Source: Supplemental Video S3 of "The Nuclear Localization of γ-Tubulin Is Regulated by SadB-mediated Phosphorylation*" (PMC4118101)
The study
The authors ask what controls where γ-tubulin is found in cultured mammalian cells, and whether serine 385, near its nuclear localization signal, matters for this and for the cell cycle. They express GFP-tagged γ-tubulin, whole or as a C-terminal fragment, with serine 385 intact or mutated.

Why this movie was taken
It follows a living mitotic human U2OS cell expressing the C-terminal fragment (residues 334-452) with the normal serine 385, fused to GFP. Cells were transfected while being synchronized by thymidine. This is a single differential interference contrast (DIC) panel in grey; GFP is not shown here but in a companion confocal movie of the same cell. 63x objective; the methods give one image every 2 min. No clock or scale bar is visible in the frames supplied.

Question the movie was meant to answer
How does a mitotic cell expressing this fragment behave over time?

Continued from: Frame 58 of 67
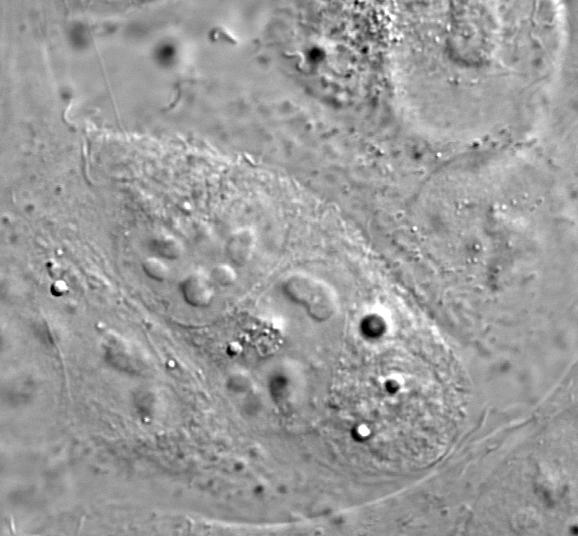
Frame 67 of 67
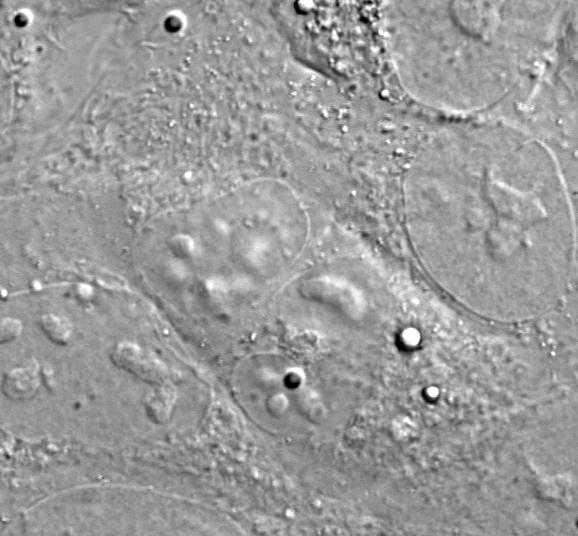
The daughters are flattening further into early interphase, and the second nucleus proves strongly lobed. An envelope now outlines a lobe around the nucleoli nearest the neighbour, and smooth nucleoplasm joins it to the lobe holding the elongated nucleolus, around the bay with the granule cluster. In the companion confocal movie the GFP fragment fills both lobes as one C-shaped region, so a single lobed nucleus is more likely than two adjacent ones. Reassembly around a centrosome-Golgi region could produce this shape.

The second daughter's rounded outer pole becomes angular, with short-lived ruffles, as expected of actin-driven respreading. Its margin vanishes in the last step, but focus jumps there, so sudden spreading cannot be claimed.

Several lines separate the nuclei until then; afterwards mainly two nuclear envelopes remain, with granular cytoplasm between. The companion movie shows GFP there at the level of ordinary cytoplasm and no dark gap. I therefore relied too heavily on the border: late furrow regression leaving one cell with two nuclei is now at least as likely as two tightly joined daughters.

The fragment-expressing cell segregated its chromosomes, furrowed almost completely and rebuilt its nuclei; abscission was never resolved, and without a matched control any subtler effect is unknown.

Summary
This U2OS cell uses its microtubule spindle to separate chromosomes and probably an actomyosin ring to divide its cytoplasm, then rebuilds nuclei and adhesions. Times assume one frame every 2 min from frame 1. The cell begins rounded, with its chromosomes nearly aligned, and turns its spindle by about 20-25° in 18 min. Sister chromatids separate at about 20 min, implying that the spindle checkpoint is satisfied. The cell elongates and furrows asymmetrically, leaving only a narrow off-centre neck by 26 min. Cortical blebs then retract. The neck stays thin until about 32 min, then broadens until about 50 min, when GFP-filled cytoplasm spans nearly the whole junction in the companion confocal movie of the same cell. A fine boundary appears across it, partly nuclear envelope. Either the furrow regresses or the daughters press tightly together; regression is at least as likely. The fragment becomes less excluded from chromatin at about 34-38 min, nuclei with probable nucleoli are recognisable by 60-72 min, and respreading follows. The curled edge along one flank from about 90 min is mostly a GFP-positive neighbour's. By 132 min the cell or pair is flat and interphase-like, with one nucleus strongly lobed around a granule cluster. Focus changes limit these timings.

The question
The movie answers partly. A mitotic cell expressing the fragment with serine 385 intact can leave metaphase, segregate its chromosomes, furrow almost completely and return to interphase. Frames 10-12 show anaphase entry, 12-14 furrowing, 31-37 nuclear rebuilding and 37-67 respreading. The fragment therefore does not impose a lasting mitotic block in this cell. Completion of cytokinesis is unproven: no abscission is resolved, the neck rewidens in frames 18-25, and at frame 67 cytoplasm with no visible gap lies between the two nuclei. Mitotic entry precedes the movie, so total mitotic duration is unknown. The companion movie of this cell, which supports the S3 identification, shows the fragment kept off mitotic chromosomes and later enriched in both nuclei, and also on filaments that look like mitochondria. The S385D cell of the study enters no such nuclear enrichment and ends as two cells with a clear gap, but one cell of each kind cannot show that the mutation causes the difference.

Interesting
1. The second nucleus ends strongly lobed (frames 58-67), as one C-shaped region in the companion movie. Chromatin may have wrapped around a centrosome-Golgi region, or the fragment may disturb nuclear envelope assembly, in which γ-tubulin is reported to scaffold lamin B1 around chromatin [PMC7690915]. I am confident of the shape, not the cause. Lamin and pericentrin imaging in z-stacks, with GFP-only and S385 mutant controls, would test this.

2. The junction broadens after near-complete furrowing (frames 18-37). It could be daughter-daughter adhesion or failed cytokinesis, as in human hepatocytes whose membrane lets go of the midbody [PMC11090133]; I lean weakly toward regression. Pressed daughters of the S385D cell also merge in the confocal image, but their gap reopens, whereas none appears here. A membrane marker with tubulin and a midbody marker would separate these, as would photobleaching to test cytoplasmic exchange.

3. The furrow closes mainly from one side (frames 12-14), with the spindle having turned beforehand. Uneven astral signalling or substrate adhesion could bias the ring. I am fairly sure of the asymmetry in this plane, and unsure of any link to the turn. Imaging RhoA activity and myosin on micropatterns, with and without the fragment, would test it.

